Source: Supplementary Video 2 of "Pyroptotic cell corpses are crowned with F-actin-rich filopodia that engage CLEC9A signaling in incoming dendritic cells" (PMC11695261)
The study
The authors use live and fixed imaging to examine the structure and actin of cells undergoing pyroptosis, a lytic, inflammatory form of programmed cell death triggered by inflammasomes, mainly in primary mouse macrophages.

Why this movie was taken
It follows actin live during activation of the CASP11 inflammasome. Mouse bone marrow-derived macrophages expressing LifeAct-eGFP (green, labels filamentous actin) were primed with PAM3CSK4 for at least 16 h, then E. coli LPS was delivered into the cells with the transfection reagent FuGENE HD. SYTOX-red (magenta, a nucleic acid dye used to report cell permeabilization) was added at 1 h after transfection, immediately before imaging. Single panel, two-colour overlay, Fast Airyscan confocal; the matching figure panels are maximum projections of Z-stacks. 92 frames; imaging lasted up to 2 h, but the frame interval is not stated and no clock or scale bar is visible in the first or last frame.

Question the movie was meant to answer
How do F-actin, cell shape and SYTOX signal change over time in individual macrophages after intracellular LPS delivery?

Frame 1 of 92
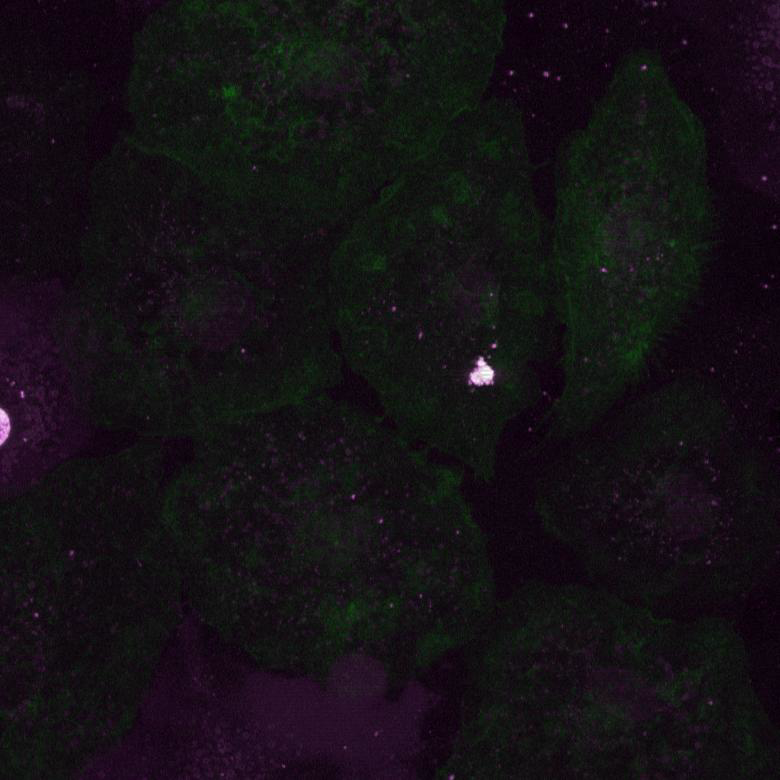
These are primary mouse macrophages, whose cortical actin meshwork, ruffles and adhesions keep them spread and let them probe and engulf. Priming with PAM3CSK4, a TLR2 ligand, prepares them for inflammasome signalling. Known from other work, LPS that reaches the cytosol is bound directly by caspase-11, which cleaves gasdermin D; its N-terminal fragments form plasma membrane pores, and NINJ1 can later drive full rupture. The movie asks how F-actin and cell shape change around the moment the membrane becomes permeable, reported by SYTOX entering and binding nucleic acids.

About an hour after transfection, most cells still look intact: they are broadly spread, LifeAct marks ruffle-like folds, cortical edges and dense patches, fine actin-rich protrusions fringe the elongated cell, and their nuclei carry little SYTOX. The population is already out of step, however. Three cells at the field margins, at the left, the bottom and the upper right corner, show diffuse SYTOX with little LifeAct, so they were probably permeabilized before imaging began. The left one also shows a strongly stained nucleus, and the bottom one pushes a rounded, SYTOX-filled bleb against the intact macrophage above it. SYTOX-channel puncta in intact cells may be endocytosed dye or transfection complexes. The intense clump over the central macrophage, probably a complex aggregate or engulfed debris, is not its nucleus. Very bright SYTOX staining also shows in the LifeAct channel here, so the clump need not contain actin.

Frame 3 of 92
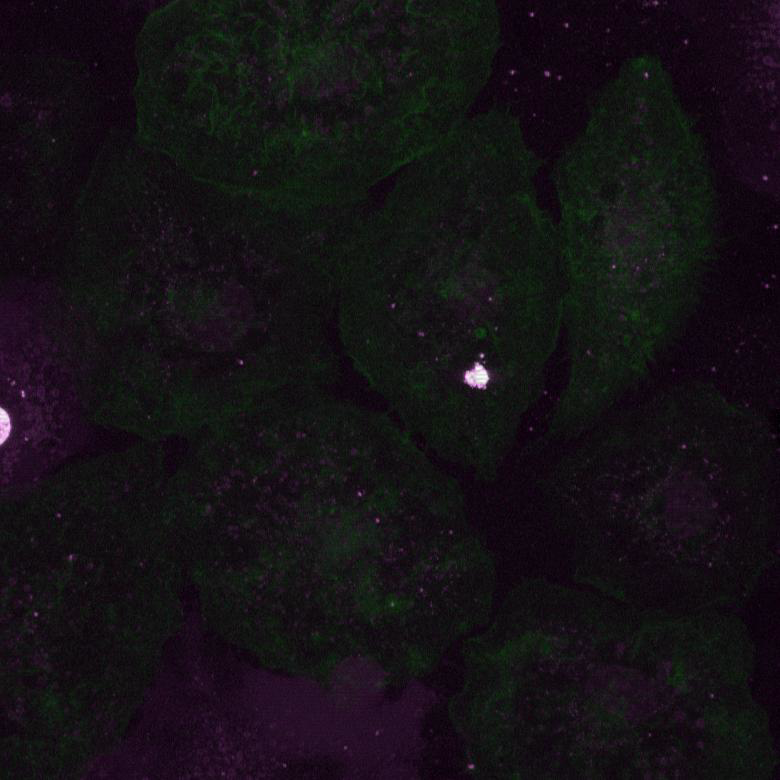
The intact macrophages are remodelling their actin while their plasma membranes still exclude SYTOX: no further nucleus has stained brightly. In the central macrophage, the LifeAct-rich patches on its upper surface fade over successive frames, while its edge facing the elongated neighbour advances to close most of the gap and gains a ruffle-like actin band. Its opposite border draws back slightly. A small F-actin ring has appeared near the bright clump, possibly around a new macropinosome or phagosome. Such turnover needs ATP and active actin assembly, so these cells are still working.

The uppermost macrophage changes most: its actin folds spread across more of the cell, and its lower border becomes a smooth, continuous F-actin line as the outline rounds slightly. That could be ordinary ruffling with some contractile tension, or an early response to caspase-11; without SYTOX entry the two cannot be separated. By contrast, the SYTOX-filled cells at the margins keep nearly fixed outlines, consistent with their having died earlier.

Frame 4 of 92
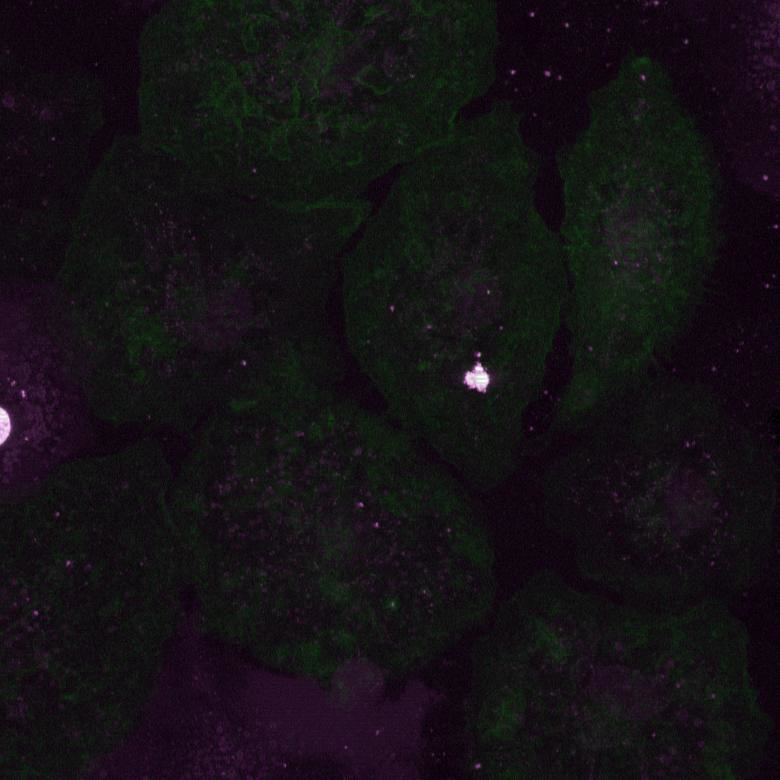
These macrophages are still renegotiating their borders through ordinary actin turnover, and none of the intact cells has newly admitted SYTOX into its nucleus. The left-central macrophage pulls away from the central one, so a continuous narrow gap now runs along a border where they had been touching or overlapping. Its corner beneath the uppermost cell gains a LifeAct-rich, angular rim, probably a ruffle or a freshly formed edge assembled by branched actin as contacts shift.

Other structures prove short-lived. The F-actin ring beside the bright clump is gone, as expected if a macropinosome or phagosome had shed its actin coat, although movement out of focus could look the same. The central cell's ruffle-like band has faded too. The uppermost macrophage keeps its surface folds but loses the smooth F-actin line along its lower border, which weakens my suggestion of contractile tension or an early caspase-11 response and favours transient edge remodelling.

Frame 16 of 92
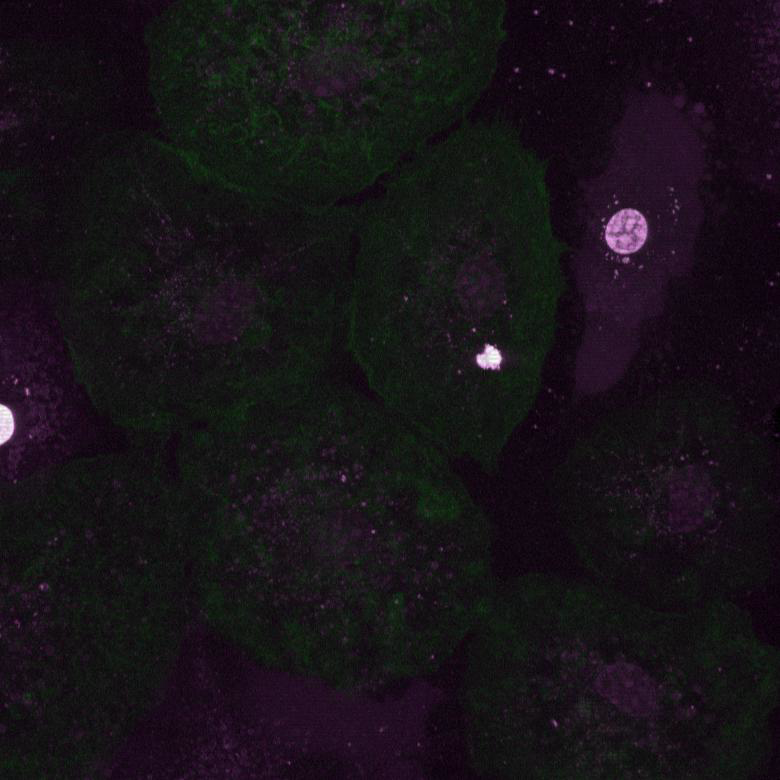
The elongated macrophage dies by lysis, probably pyroptosis triggered by caspase-11, and its actin organization fails before its membrane becomes strongly SYTOX-permeable. At first it keeps textured, LifeAct-rich edges and a last ruffle at its upper end. The label then turns smooth and diffuse and the cell body narrows while its nucleus is still dim, leaving fine protrusions or retraction fibres standing along the old edge. About two frames later the nucleus begins to take up SYTOX, and soon chromatin and cytoplasm are stained throughout, the latter probably through RNA binding, as LifeAct virtually disappears.

This order suggests cortical F-actin is dismantled early, perhaps by calcium influx and ATP loss through the first gasdermin D pores, too few to admit much dye; calcium influx and mitochondrial depolarization do occur early in other pyroptotic macrophages (PMC6294780). The later loss of LifeAct is less conclusive, because the small reporter could simply leak out. The corpse stays elongated but covers roughly 40% less area, with small bleb-like bodies at its upper end, so it has not collapsed into a ball.

At the bottom margin, the earlier corpse loses its rounded bleb, which shrinks away over a few frames by deflating or being overgrown. Other neighbours survive: the central macrophage strengthens its F-actin edge facing the new corpse. Several other nuclei are faintly clearer, but none shows comparable SYTOX entry.

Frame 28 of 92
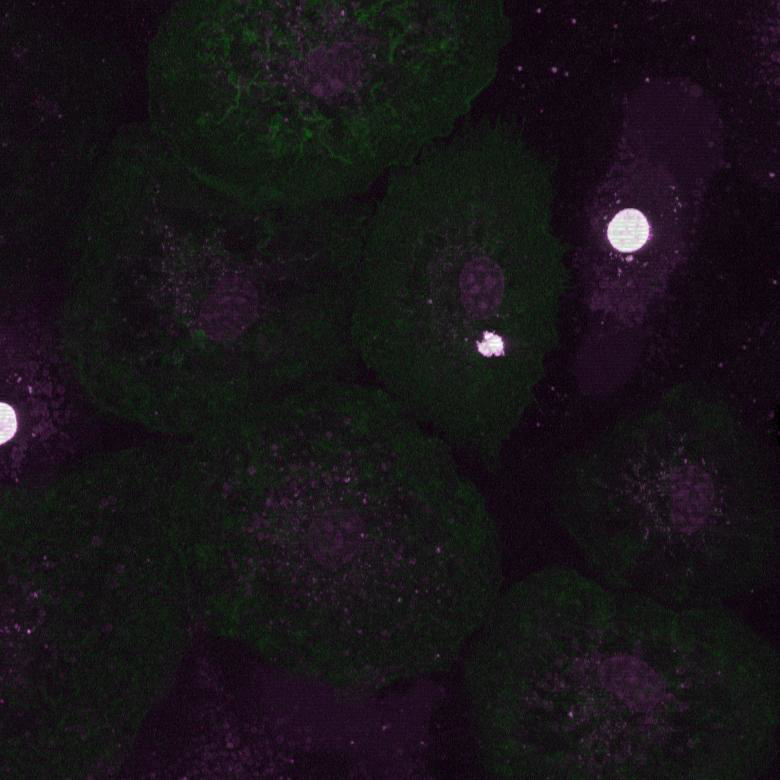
The central macrophage is losing its ordered F-actin while its membrane still largely excludes SYTOX, so it may be entering the course its elongated neighbour took. The F-actin edge it had built facing the corpse fades, and LifeAct becomes smooth and diffuse, though a fine fringe of protrusions remains. Its nucleus gradually becomes clearer, but is still far dimmer than the corpse's. Slight permeability through early gasdermin D pores could explain this, but the other intact nuclei rise at a similar pace, so slow dye uptake by intact cells remains possible.

In the corpse, SYTOX keeps binding chromatin until the nuclear signal reaches its ceiling within a few frames. Its cytoplasm separates into a grainy zone around the nucleus, probably RNA-rich ER and organelles, and smoother ends; the upper end swells slightly, as expected once no cortex resists it. The smooth ends begin to dim almost as soon as they have filled and have lost nearly half their SYTOX signal by now, while the grainy zone keeps its stain. Soluble, dye-binding RNA is probably already leaking out or being degraded.

The uppermost macrophage instead thickens its actin folds, showing active assembly continues there.

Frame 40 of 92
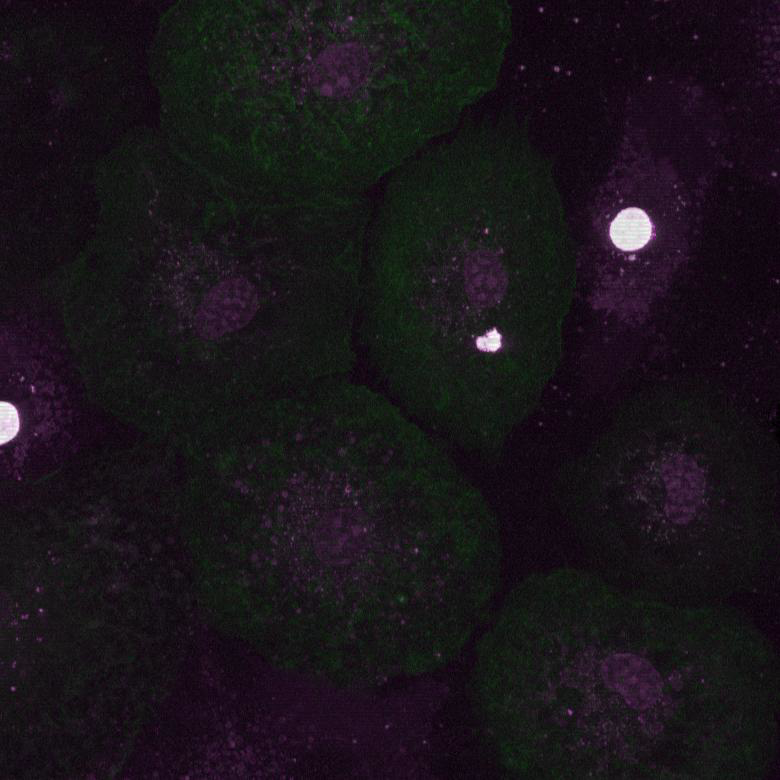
The lower-left macrophage begins to lose its actin organization in the last frames of this interval. Its patchy LifeAct meshwork turns hazy and dims near its borders, and a few small rounded bodies appear there, while its nucleus has not yet gained SYTOX. That matches the first step of the elongated cell's death, so it is probably entering caspase-11-driven pyroptosis.

The central macrophage has not followed its elongated neighbour into lysis. Its nucleus gains little SYTOX, while its LifeAct signal partly recovers, especially along the border facing the left-central cell. That border draws back into a smooth curve, reopening a gap between the two cells, and the protrusive fringe at its upper end persists. This weakens my suggestion that it was dying; its diffuse LifeAct probably reflected reversible actin remodelling, although sublytic pores countered by membrane repair remain possible. Intact nuclei brighten slowly together, which fits slow dye uptake better than synchronous pore formation.

The uppermost macrophage breaks its thick actin folds into a finer, more even meshwork.

In the corpse, the smooth ends go on losing SYTOX steadily and their outlines become indistinct, while the nucleus and grainy perinuclear zone stay stained. This resembles pyroptotic corpses that release soluble proteins yet retain organelles (PMC10611922). The loss shows no sudden step, so it need not mark a separate rupture by NINJ1.

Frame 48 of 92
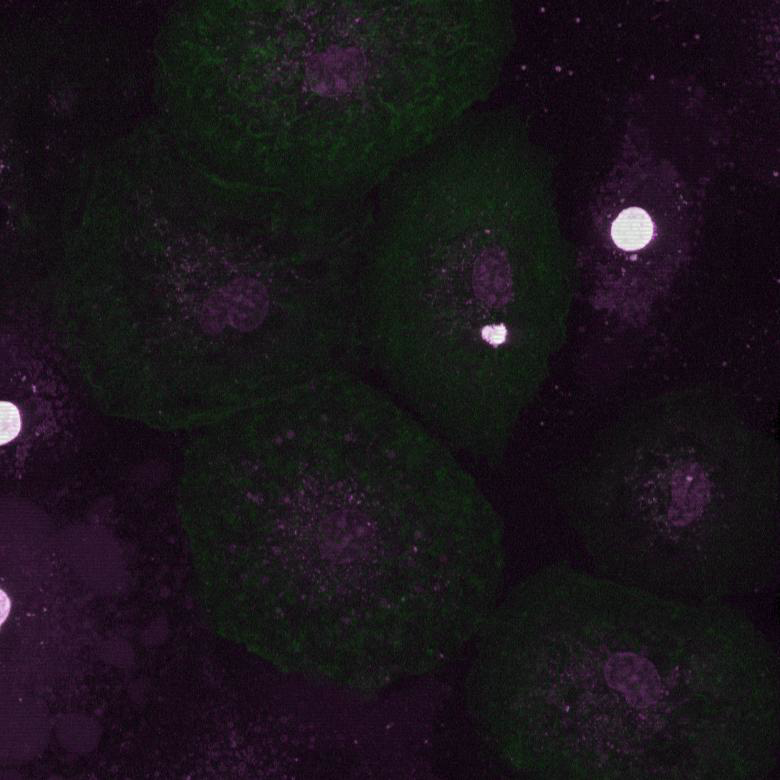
The lower-left macrophage dies by lysis, probably caspase-11-driven pyroptosis, and this time the membrane balloons conspicuously. Its LifeAct meshwork is already hazy when the interval opens, with only small rounded bodies near its border; one frame later the outer cytoplasm is crowded with rounded blebs and faint SYTOX enters. Soon LifeAct is nearly gone and SYTOX fills the cytoplasm and the nucleus at the margin, which keeps brightening. The blebs become fewer and larger, perhaps by merging, and a broad, smooth bulge persists with little further change.

Gasdermin D pores probably let in water and ions while a failing cortex releases the membrane to swell. Actin disorganization again precedes dye entry, here by about one frame, and obvious ballooning arrives together with the dye. The small bodies already present in the hazy cell mean that the very first bleb and cortical failure cannot be separated. The elongated cell bulged far less, so lysis takes different shapes here.

Survivors still remodel: the left-central macrophage builds an F-actin band along its lower edge and largely recloses its gap with the central cell. Intact nuclei show no abrupt SYTOX rise, only the same slow creep.

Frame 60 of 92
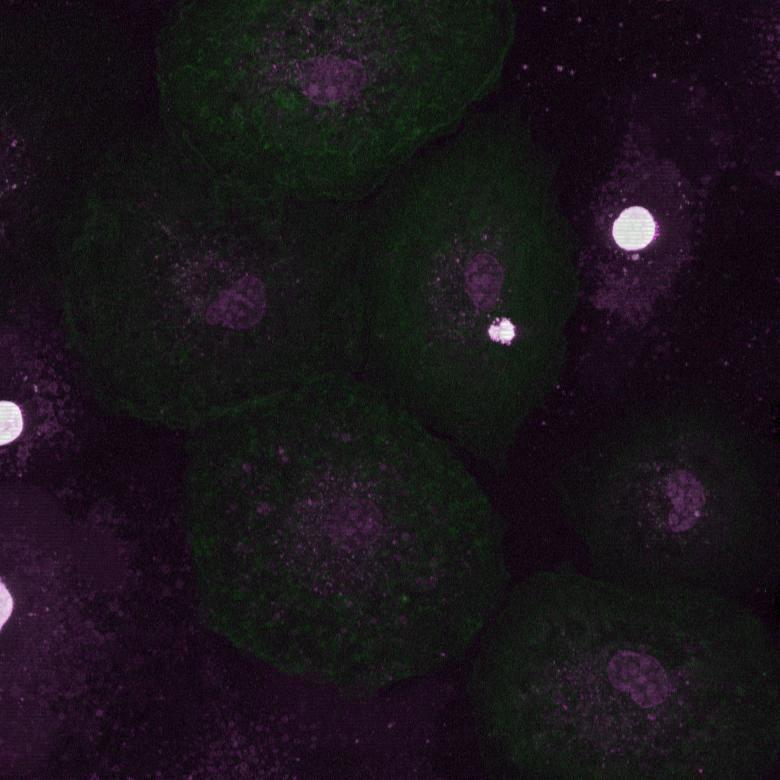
The lower-left macrophage moves from ballooning to gradual loss of its soluble cytoplasm. Its blebs dim out of step: the small outlying ones fade first and are almost gone by mid-interval, while the larger ones hold smooth SYTOX-stained cytoplasm for longer, then lose roughly a third of it and blur at the edges. A grainy residue is left with part of the broad bulge near the margin, and the nucleus stays intensely stained. The elongated corpse also lost its smooth ends gradually after dye entry, so permeabilization is quick and loss of bulk contents is slow. Continued leakage through pores, RNA breakdown, bleb deflation or NINJ1 lesions could each do this. In other pyroptotic macrophages, blocking NINJ1 clustering preserves ballooned membranes (PMC9754625), but no sudden collapse here marks its action.

No other cell lyses. The central and left-central macrophages briefly part and then largely re-close, with a transient F-actin line along the border, and the uppermost cell sharpens the actin rim facing the central cell. Intact nuclei are slightly clearer, again together, which favours slow dye uptake. The central cell's LifeAct stays mostly diffuse, yet it excludes most SYTOX, so diffuse label alone does not predict imminent death.

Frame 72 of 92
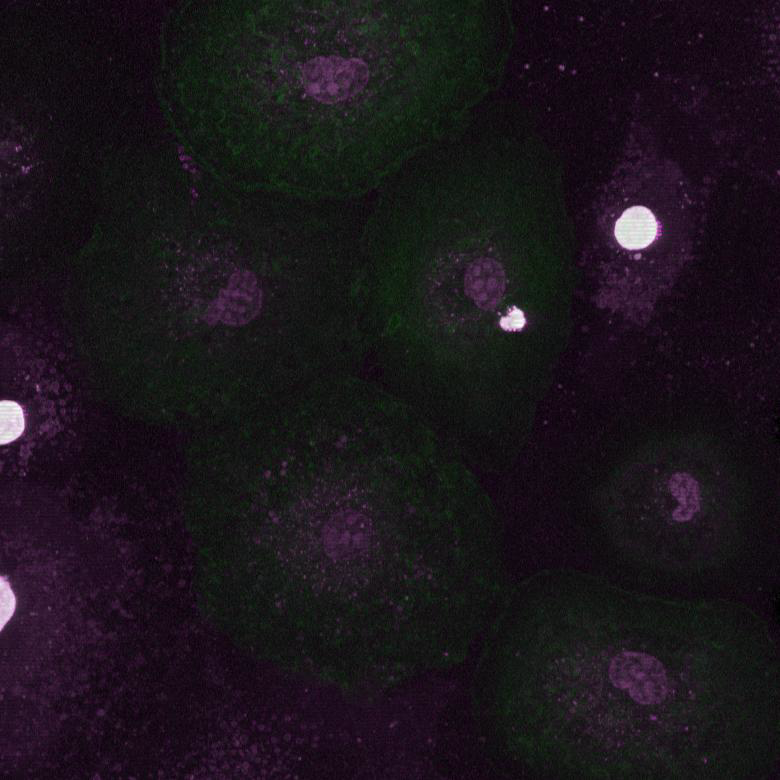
The small macrophage below the elongated corpse is pulling its LifeAct-rich body inward without becoming strongly permeable. Its angular extension toward the other cells loses LifeAct, leaving a compact, rounded, hazy body, while its nucleus shrinks and indents more deeply. SYTOX-stained material is beginning to accumulate over the open surface, and the cell's former outline stays dark against it, so a thin, actin-poor skirt of the cell probably still covers that area. This looks more like contraction or thickening of the cell body over a persisting footprint than full detachment. Nuclear SYTOX rises little, far short of the corpses. It may be an early pyroptotic step, since the elongated cell also narrowed before strong dye entry, but ordinary contraction or a focus shift remains possible.

The central macrophage is still working. It builds a small F-actin patch on its left-central border, broadens its pointed lower end, and its bright clump moves up alongside the nucleus. That movement fits engulfed cargo carried inward, though a particle on the surface could move too. The uppermost cell keeps a continuous F-actin rim along its lower edge.

The elongated corpse barely changes, consistent with its having lost its soluble contents, while the lower-left bulge keeps dimming slowly. Other nuclei show clearer chromatin texture at only modest brightness, again without abrupt permeabilization.

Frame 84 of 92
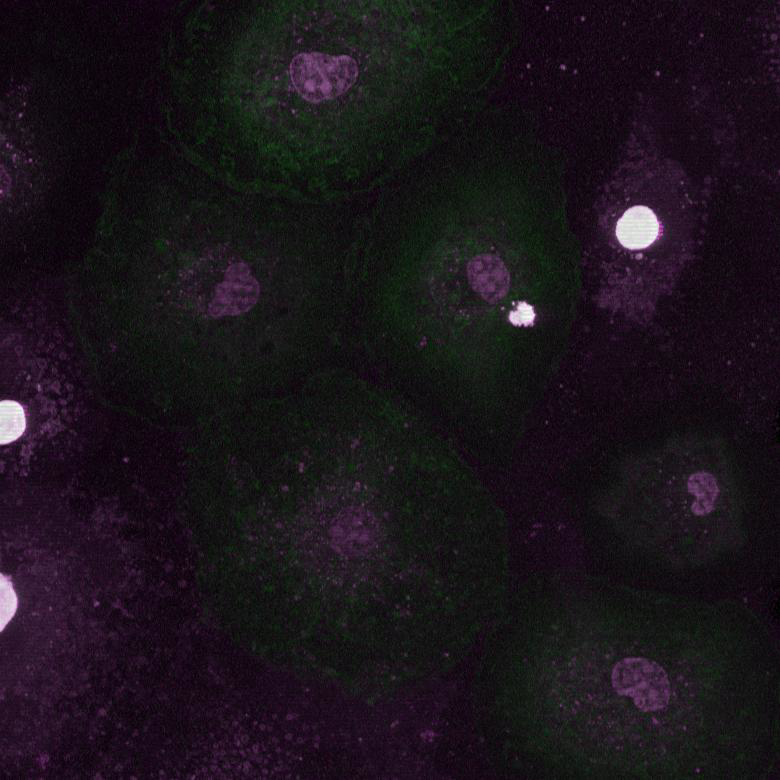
The uppermost macrophage is again building coarse F-actin folds, now concentrated just inside its lower border, where a finer meshwork had been. Its LifeAct-rich body stands apart from a thin F-actin rim across a darker, actin-poor band, as though the body is drawing inward while its edge stays in place. Its nucleus shifts, presents a broader profile with a sharper rim and brightens in SYTOX by about a quarter, the largest gain among the intact cells, but stays far dimmer than the corpses' nuclei. Sustained actin assembly argues against the early cytoskeletal failure seen in the lysed cells. The nuclear change could reflect nuclear movement or a focus shift plus slow dye uptake, although minor sublytic permeability is possible.

The small macrophage below the elongated corpse does not lyse. Its nucleus moves toward the side away from the central cell, while its hazy LifeAct body becomes more angular and shrinks by about another tenth. Its former footprint still stands dark against the brightening surface around it, so the thin skirt probably remains attached. Contraction is slowing, without the dye entry that an approaching lysis would soon bring.

The central macrophage nudges its edge toward the corpse, and its LifeAct remains largely diffuse without strong SYTOX entry. The corpses are essentially static, and no survivor has crossed abruptly into permeability.

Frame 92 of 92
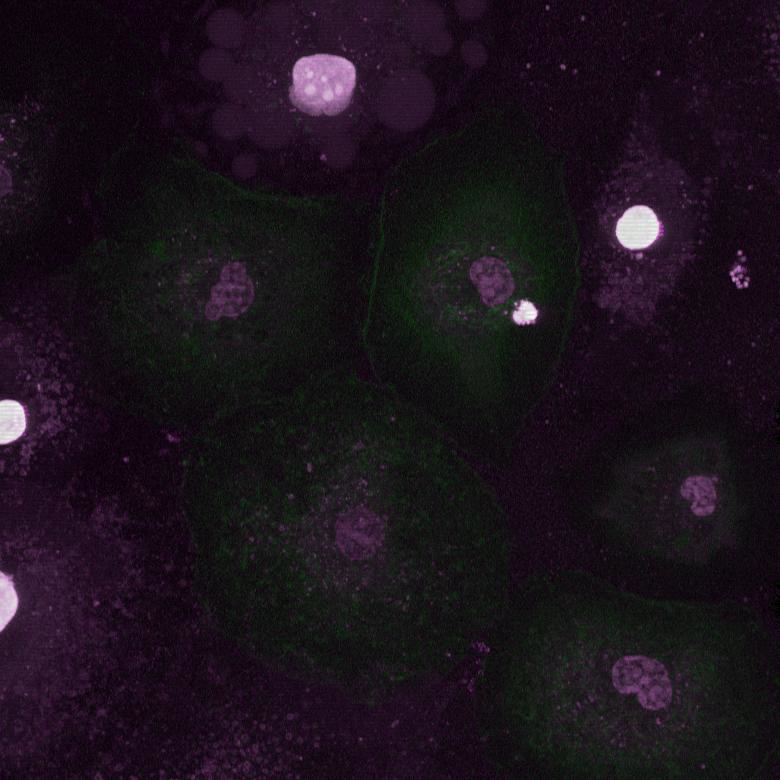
The uppermost macrophage now lyses, probably by caspase-11-driven pyroptosis, and its actin organization again fails first. Its coarse F-actin folds persist initially, then dissolve into haze over about two frames while F-actin bands along its margin thicken; the nucleus is no brighter and no blebs are visible. In the next frame LifeAct nearly vanishes, rounded blebs appear and SYTOX enters cytoplasm and nucleus, all together. The blebs enlarge as the indented nucleus fills out and brightens, with prominent chromocentres. Here loss of the folds clearly comes before ballooning, which arrives with the dye. This fits gasdermin D pores admitting ions and water after the cortex releases the membrane, although the pores themselves are not visible. The nucleus is still below the older corpses' brightness at the end, consistent with dye binding in progress, and the blebs have not emptied.

My earlier reading of sustained actin assembly was right only for that moment: it did not predict survival.

The central macrophage sharpens its F-actin edge as its gap with the left-central cell reopens. A similar line facing the new corpse probably belongs to the left-central cell, but it lies where the dying cell's marginal band had been and could be its remnant. No other cell becomes abruptly permeable, so death remains asynchronous.

